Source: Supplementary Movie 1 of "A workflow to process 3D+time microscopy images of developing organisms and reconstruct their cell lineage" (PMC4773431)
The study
The authors build software that detects nuclei, segments cells and tracks lineages in 3D time-lapse images of zebrafish, ascidian and sea urchin embryos.

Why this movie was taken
It shows the raw zebrafish images before reconstruction (the timing matches data set Dr1). A live wild-type embryo, injected at the one-cell stage with H2B-mCherry mRNA (nuclei) and eGFP-HRAS mRNA (membranes), was imaged from the animal pole by two-photon laser scanning at about 26 °C. The frame labels say nuclei orange, membranes green; the published caption gives other colours, and the rendered colours vary. Two 3D renderings of the same embryo: left, animal pole seen from inside the blastoderm; right, seen from outside, with upper sections removed (down to 68 µm below the surface). The printed clock runs from 4.17 hpf (labelled sphere stage) to 10.85 hpf (labelled 1 somite); Dr1 has 67 s per time step. Dr1 imaged volume 700 × 700 × 142 µm; no scale bar seen in the frames checked.

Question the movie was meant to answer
How do the nuclei, cell outlines and overall tissue arrangement in the imaged part of the embryo change over this period?

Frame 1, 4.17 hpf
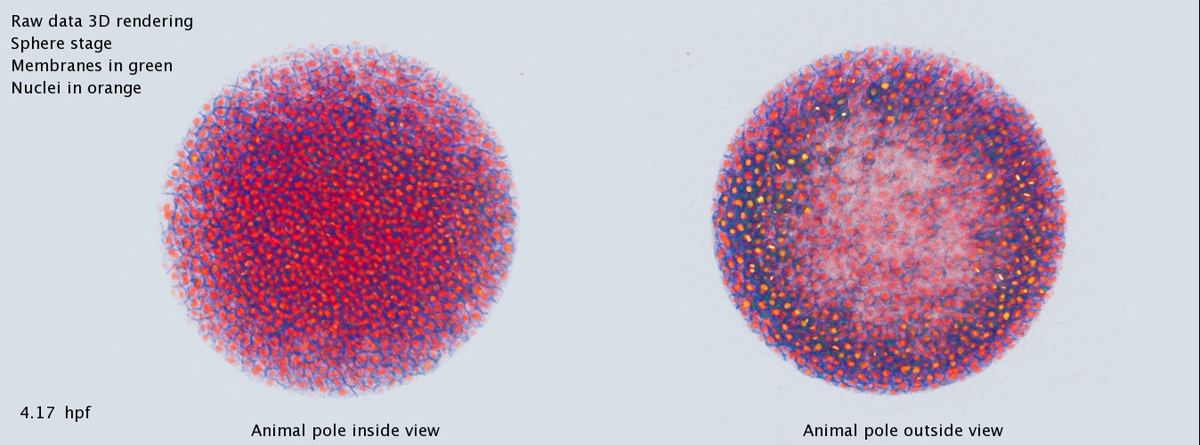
The zebrafish blastoderm is a mound of cells sitting on a single large yolk cell. From other work, a thin epithelial enveloping layer covers loosely packed deep cells, which will form the embryo proper, and a yolk syncytial layer lies beneath. H2B-mCherry marks chromatin, so it reports nuclear position and division; eGFP-HRAS outlines each cell. The recording will follow these cells from late blastula through gastrulation to the first somite, when blastoderm spreading over the yolk, internalisation and convergence normally turn a near-uniform cap into an embryo with an axis.

At 4.17 hpf the embryo is still a blastula. Closely spaced, mostly round nuclei, each set within a mesh of membranes, fill the whole imaged cap, with no midline, furrow or thickened side to betray an axis. Among them, a few compact, intense bars of H2B are probably metaphase or anaphase chromosomes seen edge-on. They are scattered among interphase nuclei, which fits the asynchronous divisions known to follow the mid-blastula transition at about 3 hpf. The paler centre of the cut-away view probably reflects signal loss with depth, not a cavity, since nuclei and membranes continue across it. Cell fates and movements cannot be read from this one frame.

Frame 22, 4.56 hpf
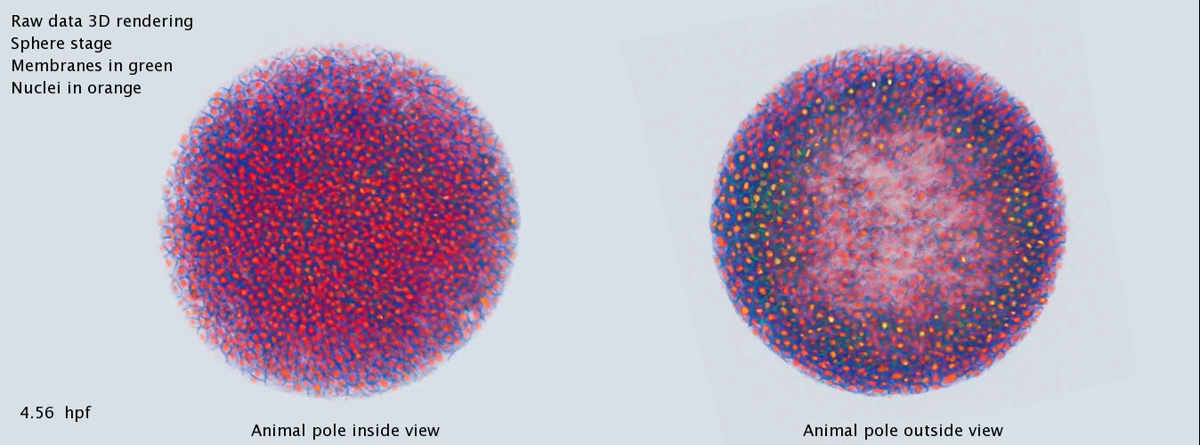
The embryo is still a blastula, and its deep cells keep dividing without coordination. Over these 23 minutes, short intense bars of condensed H2B appear and vanish at different places around the rim of the cut-away, never as one synchronous wave. This supports the earlier reading of asynchronous mitosis. Rim nuclei do not become clearly smaller or more crowded yet, so too few divisions have accumulated to change the overall packing, and individual daughters cannot be followed here.

The eGFP-HRAS outlines become stronger, probably because protein translated from the injected mRNA is still accumulating in membranes. The pale centre shrinks modestly and becomes patchier, with fewer distinct nuclei in its middle. Signal loss remains the simplest explanation, but yolk beginning to rise beneath the blastoderm is possible. In other zebrafish embryos, such doming accompanies radial intercalation of deep cells. The cap shows neither clear spreading nor an axis, so doming cannot be called yet.

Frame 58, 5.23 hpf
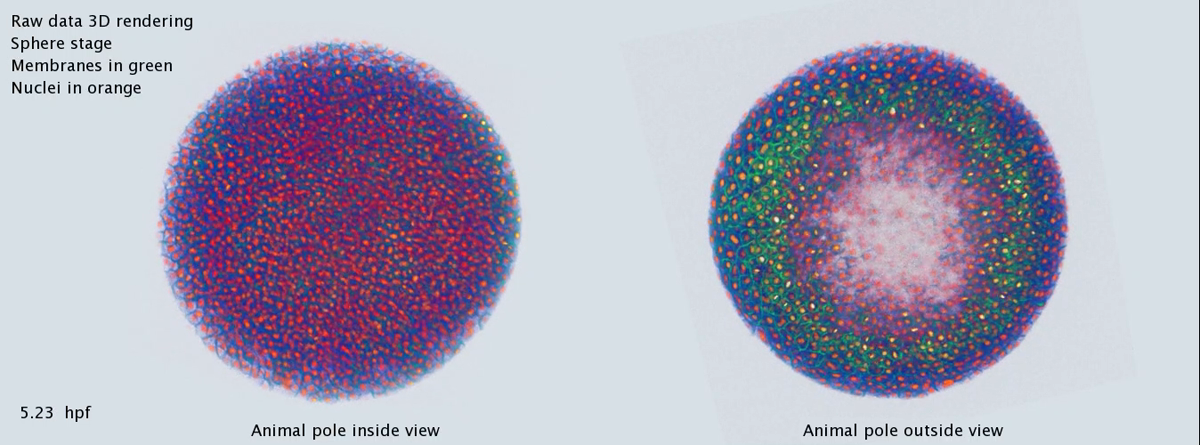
The deep cells go on dividing, and the blastoderm is probably beginning to thin and spread as yolk pushes up beneath it. Seen from inside, nuclei become slightly smaller and more numerous over these 40 minutes, which fits continued division without growth. Brief, intense H2B spots stay scattered, so mitoses remain asynchronous. The cap's sparse edge also fills in, as expected if cells are spreading outward, although its overall outline grows only a few per cent.

In the cut-away, a core nearly free of nuclei and membranes opens in the middle of the pale centre and grows severalfold in area, while the outer edge of the haze stays about where it was and the ring around it gains strong eGFP-HRAS outlines. A core that clears from the middle outward is what rising yolk should produce at a fixed depth, so doming is now the better reading. Signal loss with depth may still blur the haze around it. In other zebrafish embryos, deep cells intercalate radially during this stage, with no bias toward the surface or the yolk (PMC3744077). No axis or thickened side is visible yet.

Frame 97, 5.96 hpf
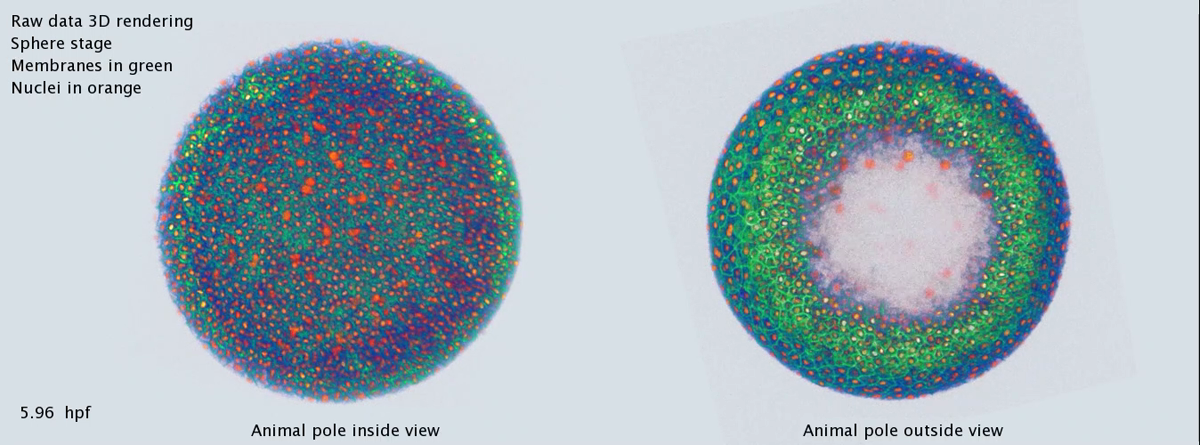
The yolk is now doming into the blastoderm. In the cut-away, small deep-cell nuclei and membrane fragments disappear from the centre, leaving a cleaner space that widens with a sharper edge, while strongly outlined deep cells stay packed around it. Seen from inside, the cells around the pole move outward in every sector, at very roughly 0.5–1 µm/min partway to the rim, so the cap is spreading as it thins. Deep cells have probably intercalated radially, though no single cell can be seen doing so; in other embryos, active expansion of the enveloping layer also drives doming (PMC5364273).

Large, sparse, soft-edged nuclei appear within the clearing from about 5.4 hpf, and stand out among smaller nuclei in the view from inside. They are most likely yolk syncytial nuclei, which share the yolk's cytoplasm and so lack membrane outlines of their own. They do not visibly divide. Most drift together across the pole toward one side rather than spreading outward in all directions as the cells above them do, so the yolk's cytoplasm probably has a flow of its own.

Despite the printed label, the embryo has probably passed sphere stage. No axis is obvious in these renderings, but the authors' tracking of this embryo marks the first few hypoblast cells near one edge from about 5.7 hpf.

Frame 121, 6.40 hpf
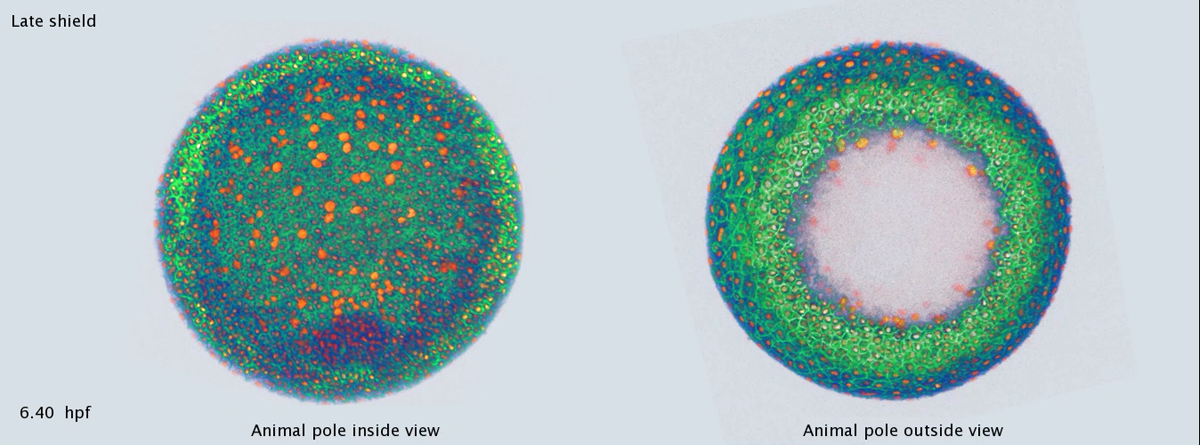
The embryo shows its first clear sign of an axis. Seen from inside, a broad band of small, crowded nuclei near one margin resolves from about 6.2 hpf into a compact patch, with no equally dense patch elsewhere around the rim. The printed label changes to late shield, and the authors' tracking of this same embryo places a growing group of hypoblast cells here. The patch is therefore most likely the front of internalised dorsal mesendoderm, the future prechordal plate, entering the imaged cap. In other zebrafish embryos these cells move from the shield toward the animal pole between yolk and epiblast. No internalising cell is itself visible.

The yolk surface meanwhile becomes smoother. In the cut-away, ragged cell fragments disappear and the cell-free centre widens slightly into a rounder outline. The presumed yolk syncytial nuclei all drift away from the side of the patch without visibly dividing. Those nearest it move toward the pole, against the outward creep of the epiblast above them, so they are not simply carried by the widening yolk surface or by that epiblast. Around them, deep cells remain tightly packed, as expected of a continuous epiblast.

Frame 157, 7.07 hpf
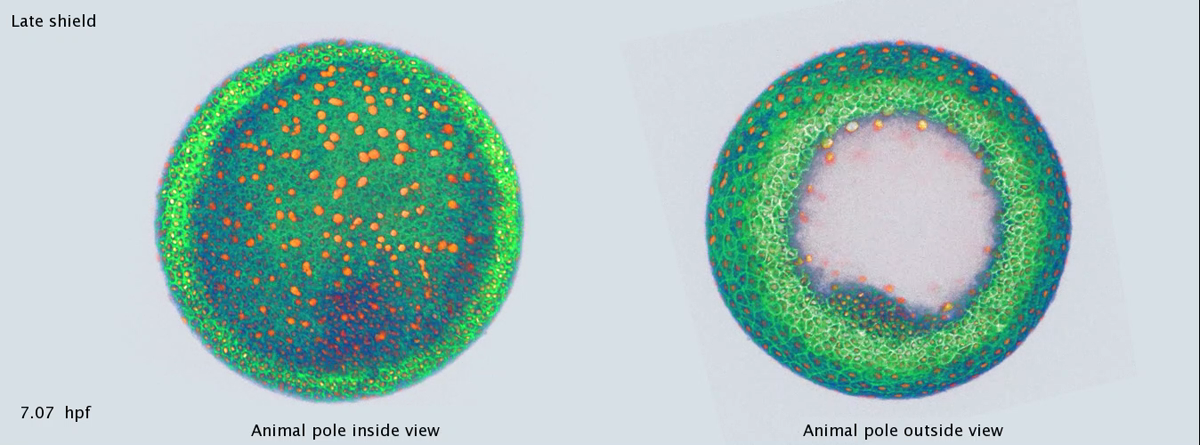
The internalised dorsal mesendoderm is advancing toward the animal pole between yolk and epiblast. The crowded patch at one margin extends inward and broadens. From about 6.6 hpf, small nuclei on that same side fill a growing wedge of the cut-away's cell-free centre, while the rest of its edge barely changes. The tissue is probably prechordal plate, migrating as a group and displacing yolk.

The yolk syncytial nuclei keep drifting away from the patch without visibly dividing. Those just ahead of it move about three times as fast as those on the far side of the pole, so they gather into a loose row. The advancing mesendoderm may drag or push the yolk's cytoplasm, adding to a drift that was already under way; in other zebrafish embryos, syncytial nuclei move with overlying mesendoderm through E-cadherin-dependent coupling. Some smaller nuclei in the row could instead be leading cells. Beside the patch, from about 6.9 hpf, a few H2B bodies line up end to end like beads, perhaps syncytial nuclei crowded or strung out by the flow.

Epiblast cells around the clearing show crisper, interlocking polygonal outlines, suggesting close packing, though eGFP-HRAS accumulation could sharpen them too.

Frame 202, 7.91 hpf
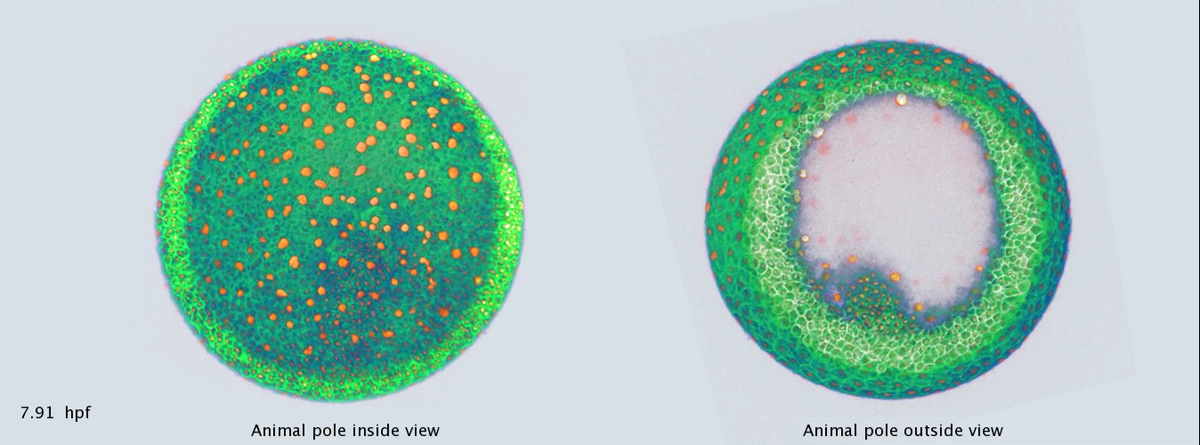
The dorsal mesendoderm is consolidating into a narrower tongue and reaches the animal pole, after slowing. In the cut-away, the broad wedge of small nuclei becomes a compact mound with receding flanks; from inside, a membrane-rich tip arrives near the centre of the cap by about 7.9 hpf. The authors' tracking of this embryo shows the hypoblast front falling to about half its earlier speed between roughly 7.4 and 7.9 hpf. This fits the prechordal plate migrating as a cohesive group, though some narrowing in the cut-away could come from tissue moving through a fixed cutting depth.

The yolk syncytial nuclei nearly pause over the same period, still without visibly dividing; only those close to the midline keep a slow drift ahead of the tongue. The patch nearly catches up with the loose row ahead, so coupling to the yolk appears partial, with cells sliding past syncytial nuclei rather than only pushing them. The beaded row of H2B bodies beside the tongue persists almost in place.

Opposite the tongue, the epiblast ring thins and the cell-free centre extends into an oval, while the epiblast outlines look larger and clearer. Ventral tissue is probably thinning as epiboly continues and perhaps as cells converge dorsally, but the blastoderm margin lies outside the imaged volume and no cell can be followed there.

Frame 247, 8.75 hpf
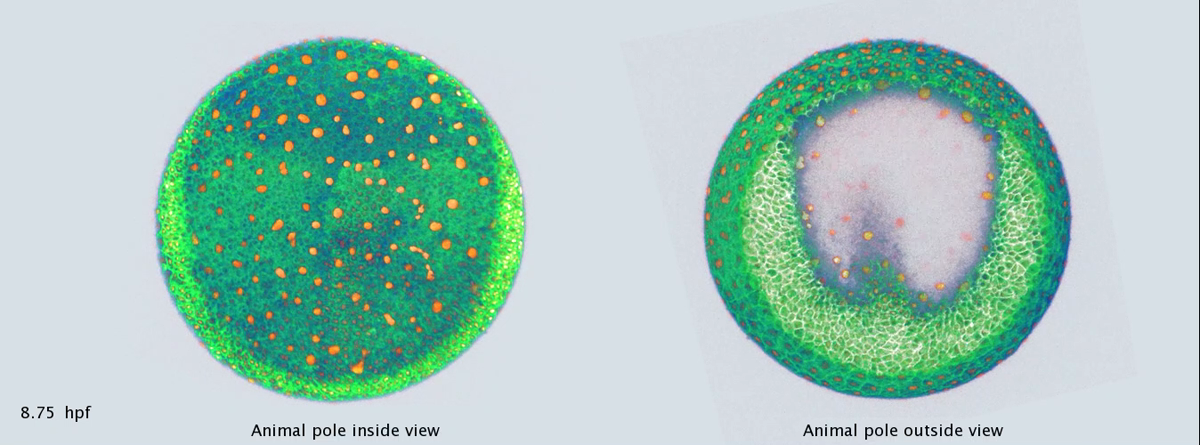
The leading mesendoderm, probably the prechordal plate, speeds up again and passes beyond the animal pole, so that by 8.75 hpf its front lies about 100 µm past the centre of the imaged cap. Seen from inside, the front is a membrane-rich lobe filled with small nuclei, moving beneath the epiblast at roughly 2 µm/min. In the cut-away, a hazy shadow spreads over the yolk ahead of the tongue, probably yolk dimmed beneath tissue above the cut. The yolk syncytial nuclei ahead travel the same way at a similar pace, and the front no longer visibly gains on them, so coupling looks closer than before. The beaded row beside the tongue persists and lags behind them.

The ectoderm becomes more asymmetric. From about 8.4 hpf a sharp front emerges across the cap on both sides of the lobe: dense, membrane-rich epiblast lies dorsal to it and thinner, sparser ectoderm ventral to it. It is probably the anterior edge of the neural plate. In the cut-away, the ring of densely packed epiblast profiles broadens dorsally but nearly disappears ventrally, turning into a horseshoe. Dorsal thickening with ventral thinning fits convergence toward the neural plate, although a slight tilt or shift of the embryo against the fixed cutting depth could exaggerate it.

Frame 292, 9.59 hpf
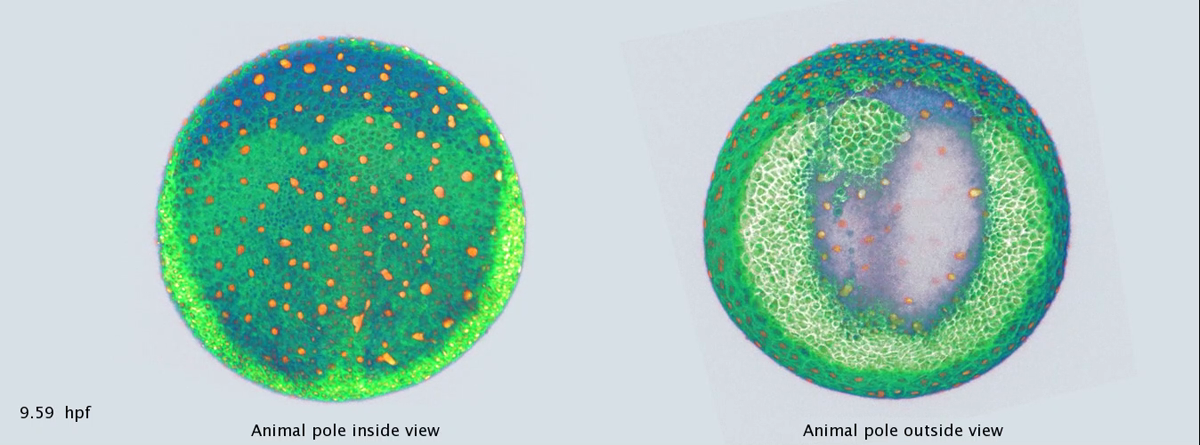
The leading mesendoderm, probably the anterior prechordal plate, keeps moving down the ventral side of the animal pole. Seen from inside, its rounded lobe advances through the forward edge of the broader membrane-rich tissue, perhaps the anterior neural plate, and slightly beyond it. Movement is fastest now: the authors' velocity map of this embryo peaks along the midline at about 9.0–9.4 hpf. In the cut-away, a small patch of outlined cells emerges beyond the pole at about 9.3 hpf and grows into a compact polygonal group, as expected of a cohesive mass descending to the cutting depth. It lies where the authors' tracking places the hypoblast group, though deepening of overlying neural ectoderm could contribute.

Epiblast on both flanks broadens and closes in, narrowing the yolk space, while the ventral gap remains. This fits convergence and thickening of the neural plate, although the fixed cut also matters. Syncytial nuclei along the midline drift ventrally at about 2 µm/min, the fastest yet, while the beaded row beside them moves the same way at roughly half that rate, so the flow is strongest under the advancing mesendoderm. Membrane-bound fragments in the shadowed yolk may be stray mesendodermal cells.

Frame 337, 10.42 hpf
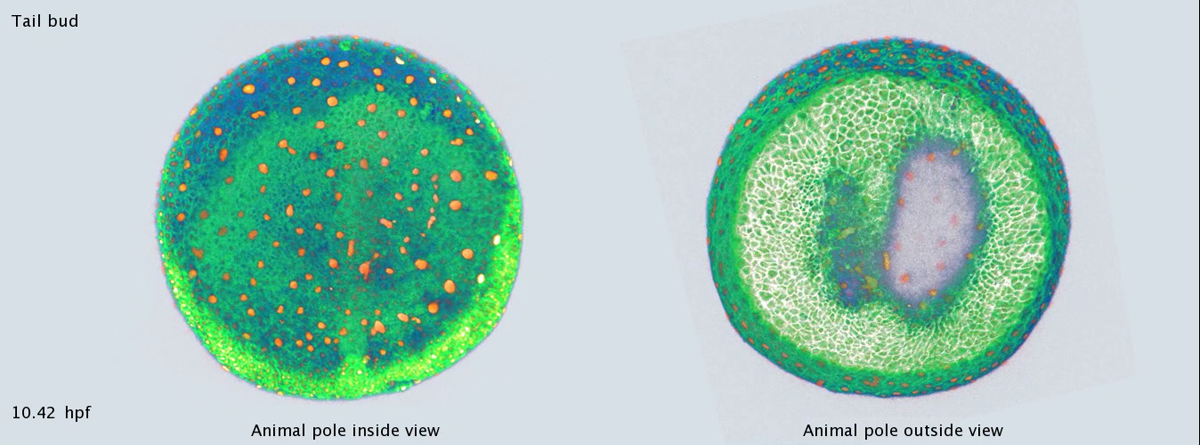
The anterior embryo is closing into a continuous, thickened rim around the yolk as the clock passes the tail-bud label. The cell group beyond the animal pole, probably anterior prechordal plate, broadens and by about 9.9 hpf runs into the neighbouring flank without a clear border. Cells then appear across the remaining ventral gap, closing the horseshoe by 10.4 hpf. This probably combines descending mesendoderm with a deepening neural plate; with their border lost, not all these cells can be assigned to prechordal plate here, although the authors' tracking keeps a broad hypoblast group beyond the pole.

The yolk space shrinks, and hazy membrane signal fills its shadowed side from about 10.1 hpf, as if midline tissue above is reaching the cutting depth. From inside, the leading lobe still creeps ventrally while midline movement slows, and a membrane-rich strip sharpens at the dorsal midline between darker flanks. It may be axial mesoderm or the early neural keel bulging toward the yolk, as expected of continuing convergence. A slow shift in embryo depth could exaggerate the thickening. The syncytial nuclei slow too, and the beaded H2B row drifts ventrally along with them, by some 50 µm, instead of lagging as before.

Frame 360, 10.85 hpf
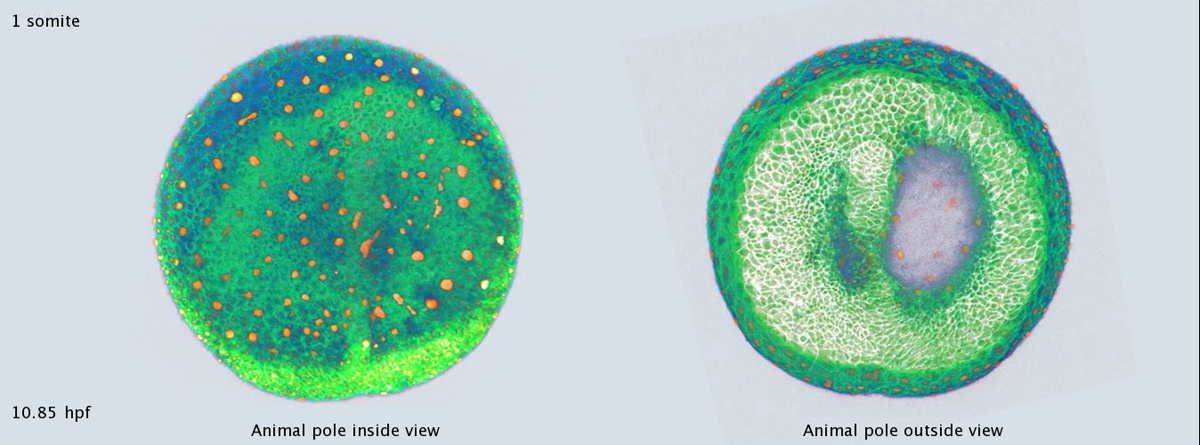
Tissue along the embryonic midline is thickening inward over the yolk, supporting the earlier guess that it was approaching the cutting depth. In the cut-away, outlined cells emerge beside the yolk space, clearly by about 10.57 hpf, and grow into a rounded, tightly packed group, while the shadowed area beside it shrinks to a small remnant at its dorsal end. This is probably anterior neural tissue, the early brain rudiment. In other zebrafish embryos, neural plate cells converge on the midline and internalise there, thickening the plate (PMC12227548), and in the authors' tracking most hypoblast cells by now lie farther ventrally, with only scattered ones behind. Lineage cannot be assigned in these renderings, and a slow shift in embryo depth could contribute.

The open yolk space narrows only slightly, so thickening is now concentrated on the midline side. The dorsal midline strip persists from inside, but tissue beside it fills in and it stands out less. Yolk syncytial nuclei keep drifting ventrally, at roughly half their fastest rate and without visibly dividing; a few irregular ones along the midline, already elongated or bent, travel with them, perhaps deformed by the tissue above. Despite the printed 1-somite label, no somite boundary is visible in this anterior view.

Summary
The blastoderm turns from a near-uniform cap on the yolk into an anterior embryo with a dorsal midline. From 4.17 to about 5.2 hpf, scattered condensed H2B shows deep cells dividing asynchronously, and by the end nuclei are slightly smaller. Yolk begins to clear the cut-away's centre before 5.2 hpf and has domed by 5.96 hpf, exposing large, sparse nuclei, probably yolk syncytial, as surrounding cells spread outward from the pole; radial intercalation, known from other embryos, likely helps thin the cap.

From about 6.2 hpf a crowded patch, most likely internalised dorsal mesendoderm, marks one side; the authors' tracking of the same embryo also labels hypoblast there. It advances between yolk and epiblast, slows between about 7.4 and 7.9 hpf as it reaches the pole, then speeds up, lies about 100 µm beyond the pole by 8.75 hpf and continues down the ventral side. Meanwhile epiblast thickens dorsally and thins ventrally, with a sharp border, probably the anterior edge of the neural plate, by 8.75 hpf. Cells close the ventral gap in the cut-away by 10.4 hpf, and midline tissue bulges over the yolk by 10.85 hpf. Fates are inferred from position, and rising eGFP-HRAS partly explains the sharper outlines.

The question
The movie answers this partly: clearly for tissue arrangement, less so for single cells. Small, crowded nuclei filling the cap at 4.17 hpf give way to an open yolk space with sparse, large nuclei at 5.96 hpf. A dense patch at 7.07 hpf shows one-sided organisation. At 9.59 hpf, outlined cells beyond the pole and a broad flanking epiblast show regional thickening; at 10.85 hpf, closely packed polygons nearly surround a reduced yolk space. Outlines change from a faint mesh to sharp polygons, though reporter accumulation contributes. Individual divisions, intercalations and lineages cannot be followed by eye, the blastoderm margin is unseen, and the fixed cut mixes movement with depth.

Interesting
First, the presumed syncytial nuclei drift in one direction, away from the future dorsal side, from about 5.5 hpf, before the crowded patch is visible. They then speed up just ahead of the mesendoderm, nearly pause when it slows, and are fastest, about 2 µm/min along the midline, from about 8.8 to 9.6 hpf. Adhesion to the mesendoderm could explain the shared pace, but the early drift suggests that yolk flow also contributes. I am confident of the shared direction and timing, not the cause. Tracking both populations with a syncytial-layer label, then reducing E-cadherin in that layer, would test it.

Second, some H2B bodies beside the mesendoderm form a beaded row (from about 6.9 hpf), which later drifts ventrally, and others along the midline are elongated or bent. They could be syncytial nuclei crowded or deformed by tissue, or fragments of dying cells. My confidence is low. A nuclear-envelope marker, a syncytial-layer label and a cell-death reporter would distinguish these.

Third, the cell group emerging beyond the pole at about 9.3 hpf, and later the remaining yolk space, lie to one side in the cut-away. Embryo tilt is the likeliest cause; real left-right asymmetry is possible but doubtful. Realigned volumes from several embryos, with *gsc* and neural reporters, would test this and confirm the group's identity.

